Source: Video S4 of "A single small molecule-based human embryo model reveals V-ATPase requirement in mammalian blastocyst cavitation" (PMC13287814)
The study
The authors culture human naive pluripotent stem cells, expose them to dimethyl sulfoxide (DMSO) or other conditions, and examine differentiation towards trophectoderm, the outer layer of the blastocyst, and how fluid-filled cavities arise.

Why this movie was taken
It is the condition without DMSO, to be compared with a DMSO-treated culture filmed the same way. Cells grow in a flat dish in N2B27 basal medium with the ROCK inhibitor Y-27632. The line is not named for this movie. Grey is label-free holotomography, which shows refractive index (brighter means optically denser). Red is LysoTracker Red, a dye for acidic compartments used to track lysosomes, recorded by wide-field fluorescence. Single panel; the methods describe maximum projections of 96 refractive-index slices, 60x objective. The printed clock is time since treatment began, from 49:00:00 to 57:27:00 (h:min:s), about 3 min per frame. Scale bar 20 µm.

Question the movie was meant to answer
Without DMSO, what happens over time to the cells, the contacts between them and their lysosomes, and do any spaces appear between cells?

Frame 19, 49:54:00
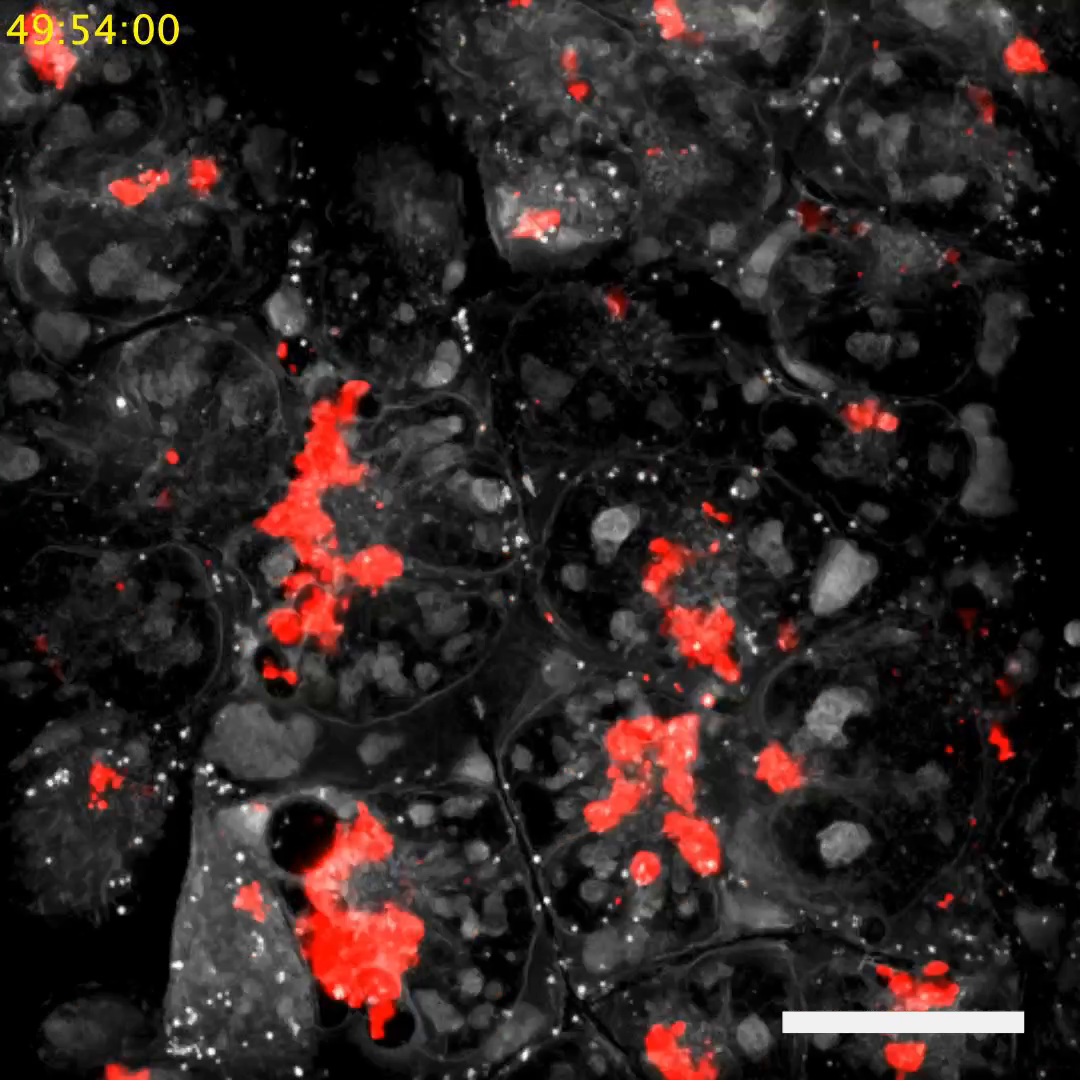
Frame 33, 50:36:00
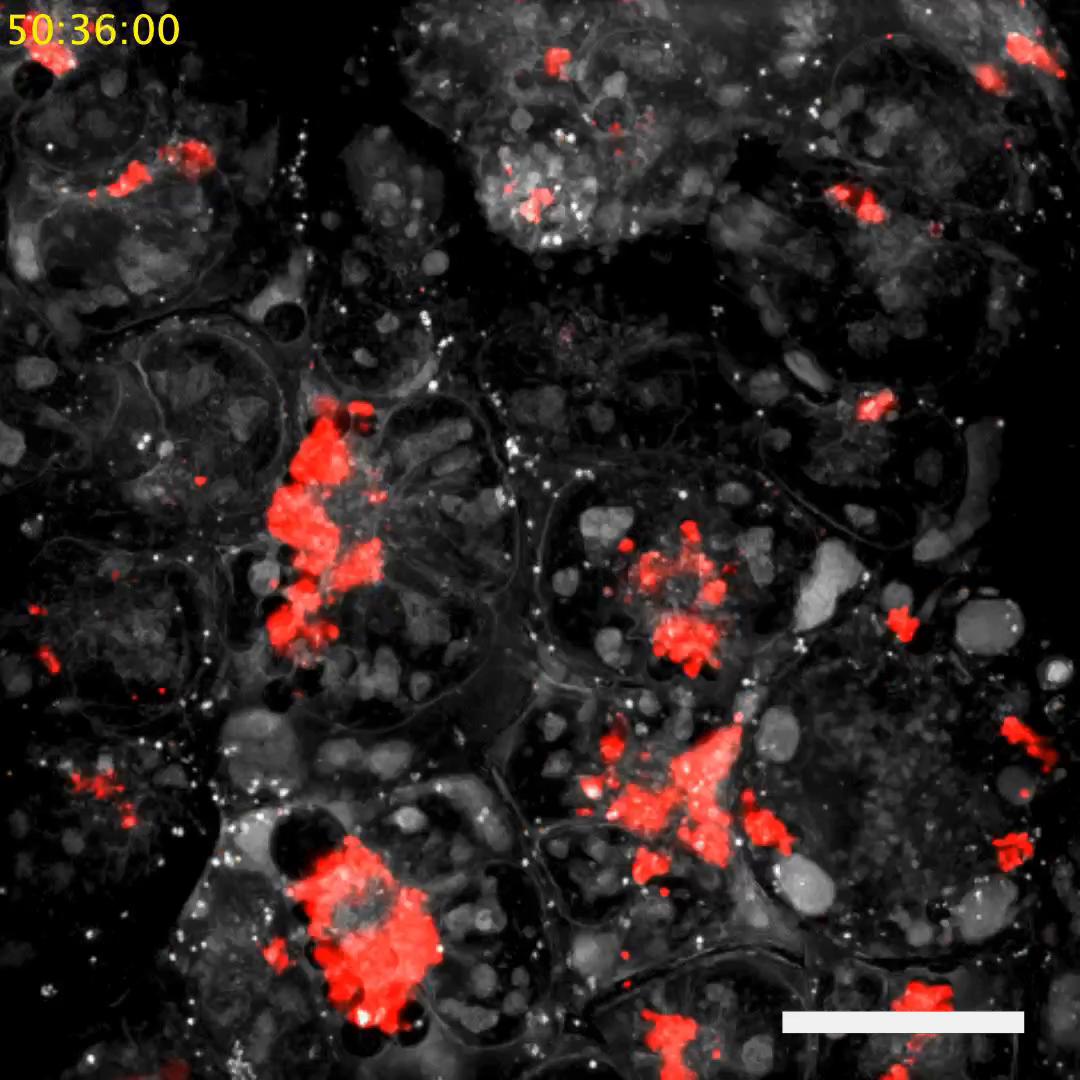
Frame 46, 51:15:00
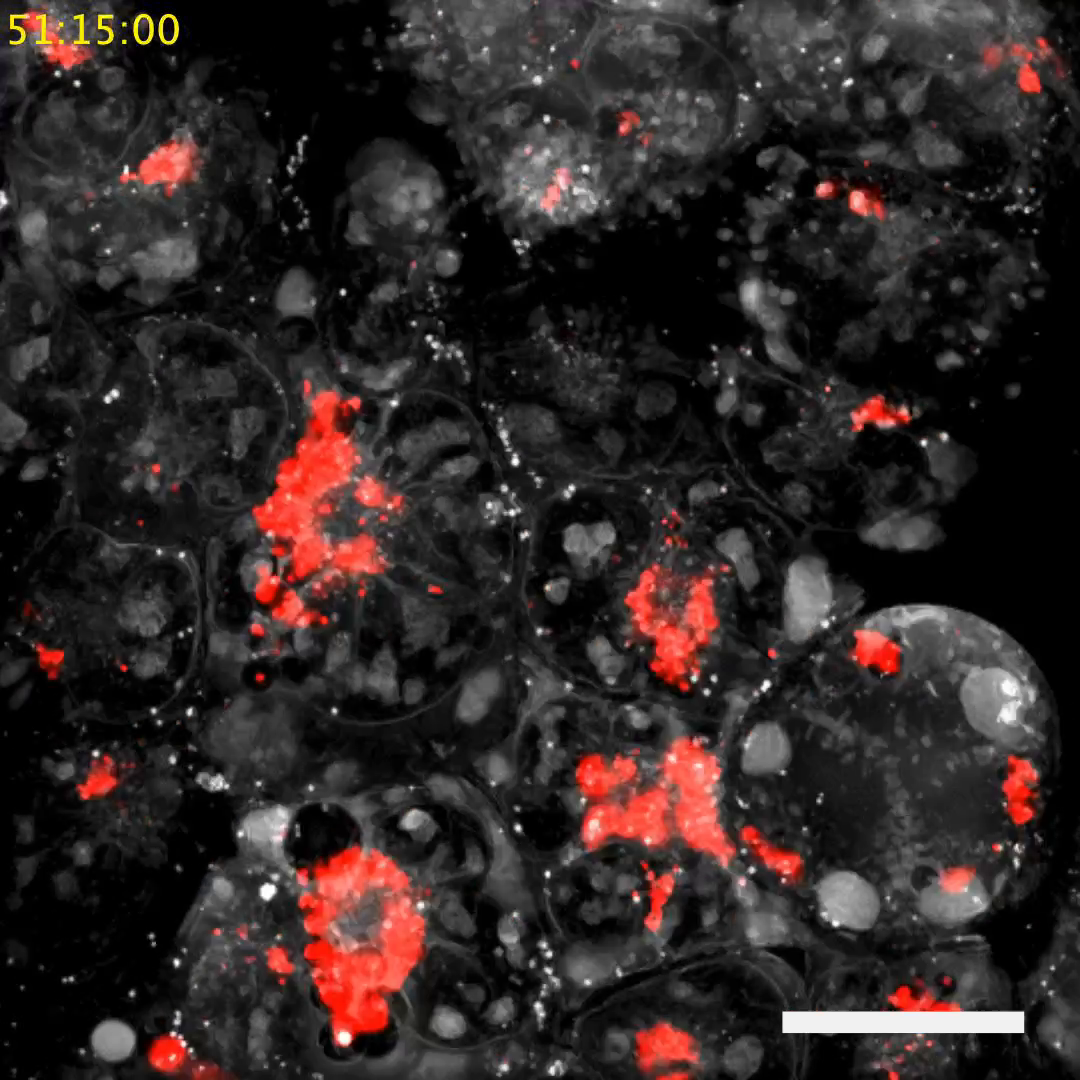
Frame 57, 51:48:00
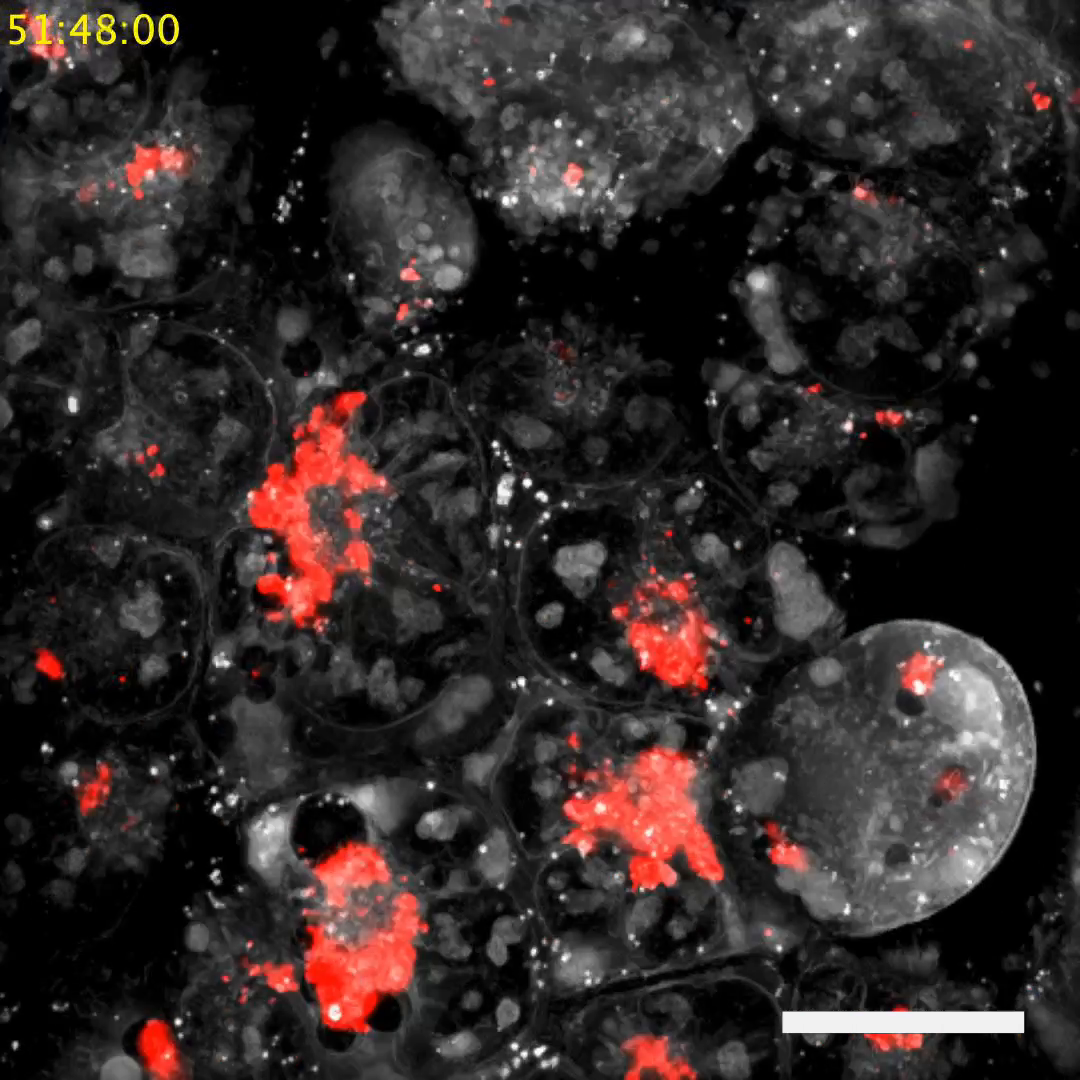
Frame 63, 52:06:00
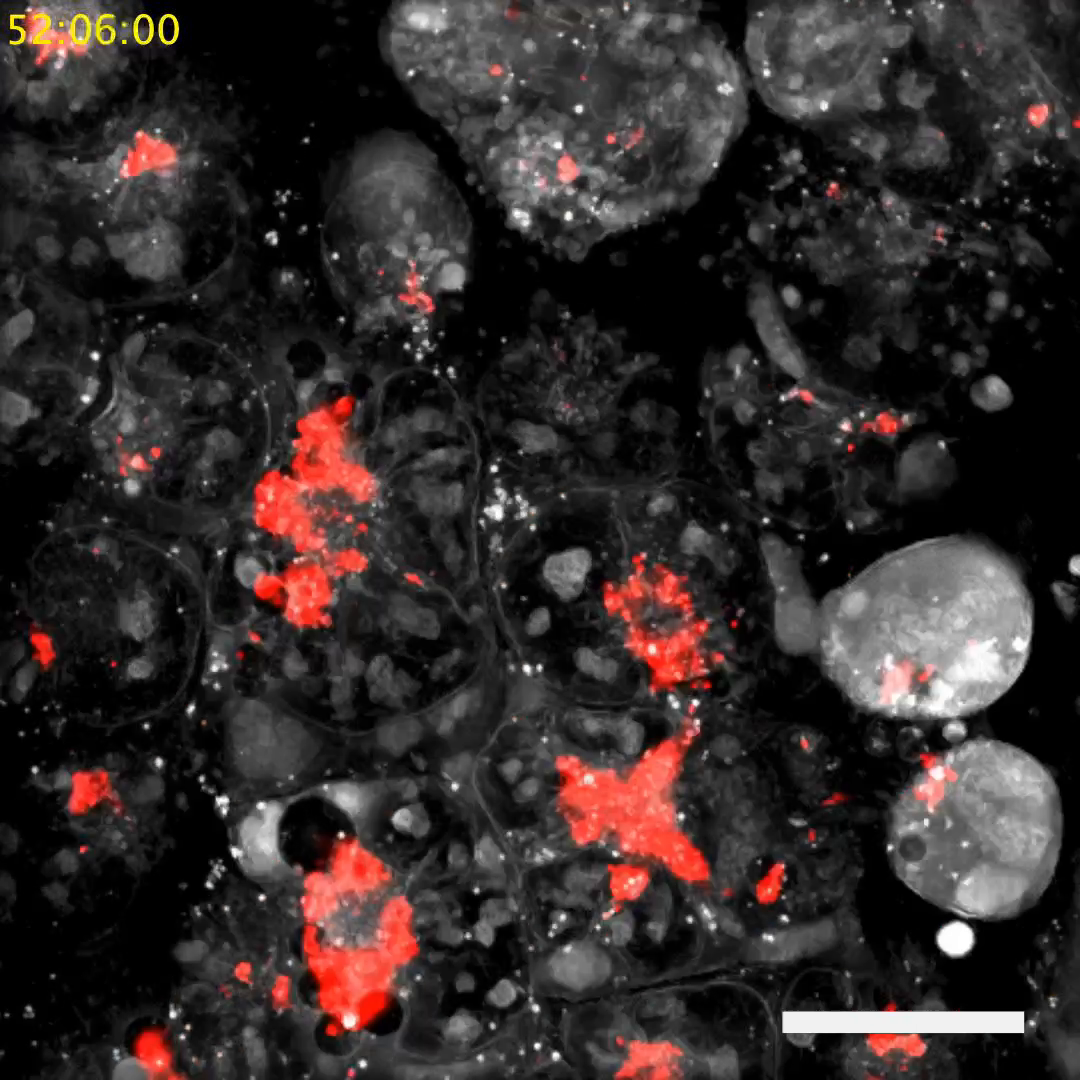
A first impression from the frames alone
Smooth organelle-free bodies round up at mitotic entry, then spread along the cortex like a liquid. Seen: around 50:24-50:36, several homogeneous dense bodies about 4-6 µm across become rounded at the cell edge as the nucleoli vanish. By 51:24-51:39 they flatten against the margin and lose their outlines, and dense smooth patches remain at the edges of the free daughters at 52:06. Rounding followed by wetting of a surface is what a fluid or soft phase would do. Inference: these could be glycogen-rich or other organelle-excluding cytoplasmic domains reorganised at mitosis, rather than blebs or debris. The notes describe them as deformable cytoplasm but leave open why organelles are excluded. Similar smooth bodies lie between and inside other cells from 49:00.

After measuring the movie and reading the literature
Dense cell lumps round up as cells divide
In all three cells filmed entering division, smooth dense lumps appeared at the cell edge at about the time the nucleus broke down, and in four dividing cells followed to the end they later flattened or faded; what they are made of is unknown.

Human naive stem cells kept two days in basal medium contain smooth, dense patches of cytoplasm. The first reader saw such bodies round up in one cell that later divided in three, then spread along its edge. The rounding is real and recurs; the liquid-like spreading is only partly supported, and the material is untested.

Before division the tripolar cell shows two nucleoli and a blurred smooth patch at its lower left. At frame 29 the nucleoli are fading discs; one 3-min step later they are gone and compact ovals sit at the margin. The best-tracked body goes from solidity 0.55 to 0.95 in that step, stays 4-5 um across for over an hour and loses its outline at frame 54. Neighbouring tissue does not jump at the same time.

Five dividing cells were seen in the two full-projection films, and all five hold such a body. Entry was caught in three: the tripolar cell, a second cell in the same film and one in the DMSO film. Each gained its body at about nuclear breakdown. Loss was followed in four of four, but not at one fixed stage: before clear anaphase in the tripolar cell, at anaphase in the DMSO cell, after cleavage in the second cell, where automatic tracking failed and continuity is uncertain. Two divisions in Video S6 show none, though that film gives single slices much earlier in treatment.

Two further results narrow the claim. Compact dense bodies also occur in interphase neighbours, so roundness is not exclusive to division. And of the tripolar cell's bodies, two flatten against the free margin while others stay compact until near anaphase; many bright patches in the new daughters are probably chromosomes. I saw no fusion. Flattening under a moving cortex would happen to any soft object.

The most economical reading is a glycogen store, squeezed into wedges by large nuclei and released when the nucleus breaks down. Glycogen bodies with defined boundaries are documented in human pluripotent cells, but nothing here identifies the material. A mitotic condensate, or ER or filament reorganisation, remains possible. Blebs and debris fit poorly: the bodies lie inside the freed cell's outline and appear in the paper's separate top and bottom stacks.

The paper shows them in Fig. S10f without comment. Nine searches found no report of this behaviour in mitosis. What is left as new is the shape change through division in living cells. Original z-stacks and a glycogen stain or synthesis block would decide.

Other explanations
1. A cell-cycle-gated condensate (about 15%). For: abrupt onset in 3 of 3 entries, loss near division. Against: smooth patches exist before entry; similar bodies exist in interphase neighbours; loss is not tied to one stage (before clear anaphase in the tripolar cell, at anaphase in S5, after cleavage in the S4 left cell).
2. Ordinary cytoplasm or geometry seen through a maximum projection (about 12%). For: the film is a maximum projection, and bulging of the free margin goes with brightening of the upper-right body. Against: a maximum projection does not add up thickness; sharp edges; bright ovals also appear in this cell in the paper's separate top and bottom stacks at 51 h.
3. Blebs, overlying cells or debris (about 5%). Against: stable for over an hour and inside the smooth outline of the freed cell at frames 48-57.
4. Intermediate-filament aggregates or piled-up endoplasmic reticulum (about 10%). Both reorganise in mitosis; size and smoothness make them less likely, from general knowledge. Untested.
5. Lipid droplets (about 3%). Against: they flatten and fade and are not very bright.

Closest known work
Nearest: PMC4643957 (opened, passages): glycogen aggregates and bodies with defined boundaries in human ES and iPS cells by electron microscopy, raised by BMP-4 and GSK3 inhibition. Same: cytoplasmic bodies in human pluripotent cells. Different: fixed cells, and the passages read do not describe mitosis. Left as new: the change of shape through division in living cells; not that such bodies exist.
PMC13142325 (opened, passages): holotomography of human pluripotent colonies with mitotic phases and 'high-RI intracellular blobs'. Different: the passages read do not link blobs to mitosis or identify them.
PMC12706056 (abstract opening only): glycogen phase separation in E. coli; same physical idea, other organism.
PMC13337110 (abstract only): ER redistribution at mitotic entry; bears on rival 4.
PMC6744490 (abstract only): vimentin moves to the cortex in mitosis; bears on rival 4.

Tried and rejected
Measurements against the reading: (a) the strict blob detector gave 0 in the S4 left cell at frames 88-122, including 96-98 where a body is plain by eye, and outline tracking failed there too; only local contrast found it, so that cell is weaker evidence. (b) In that cell, frames 84-88 already give a compact object of similar filter response (50-58) at another place, about (111-131, 556-572), perhaps a patch or nucleolus; and between frames 100 and 106 the peak moves and drops (45 at frame 104), so continuity of one body across division is not shown. (c) The object count includes nucleoli and a neighbour's body, and is only 2 at frame 30. (d) Interphase bodies can be compact, so 'only during division', my first title, was withdrawn. (e) S5 has 94 near-duplicates in 178 frames, so its timing is coarser than it looks, and absence before frame 71 is by eye. (f) S6 shows none in 2 divisions. Display brightness was not read as refractive index or concentration, as overall brightness rises through S4 and display parameters were adjusted.

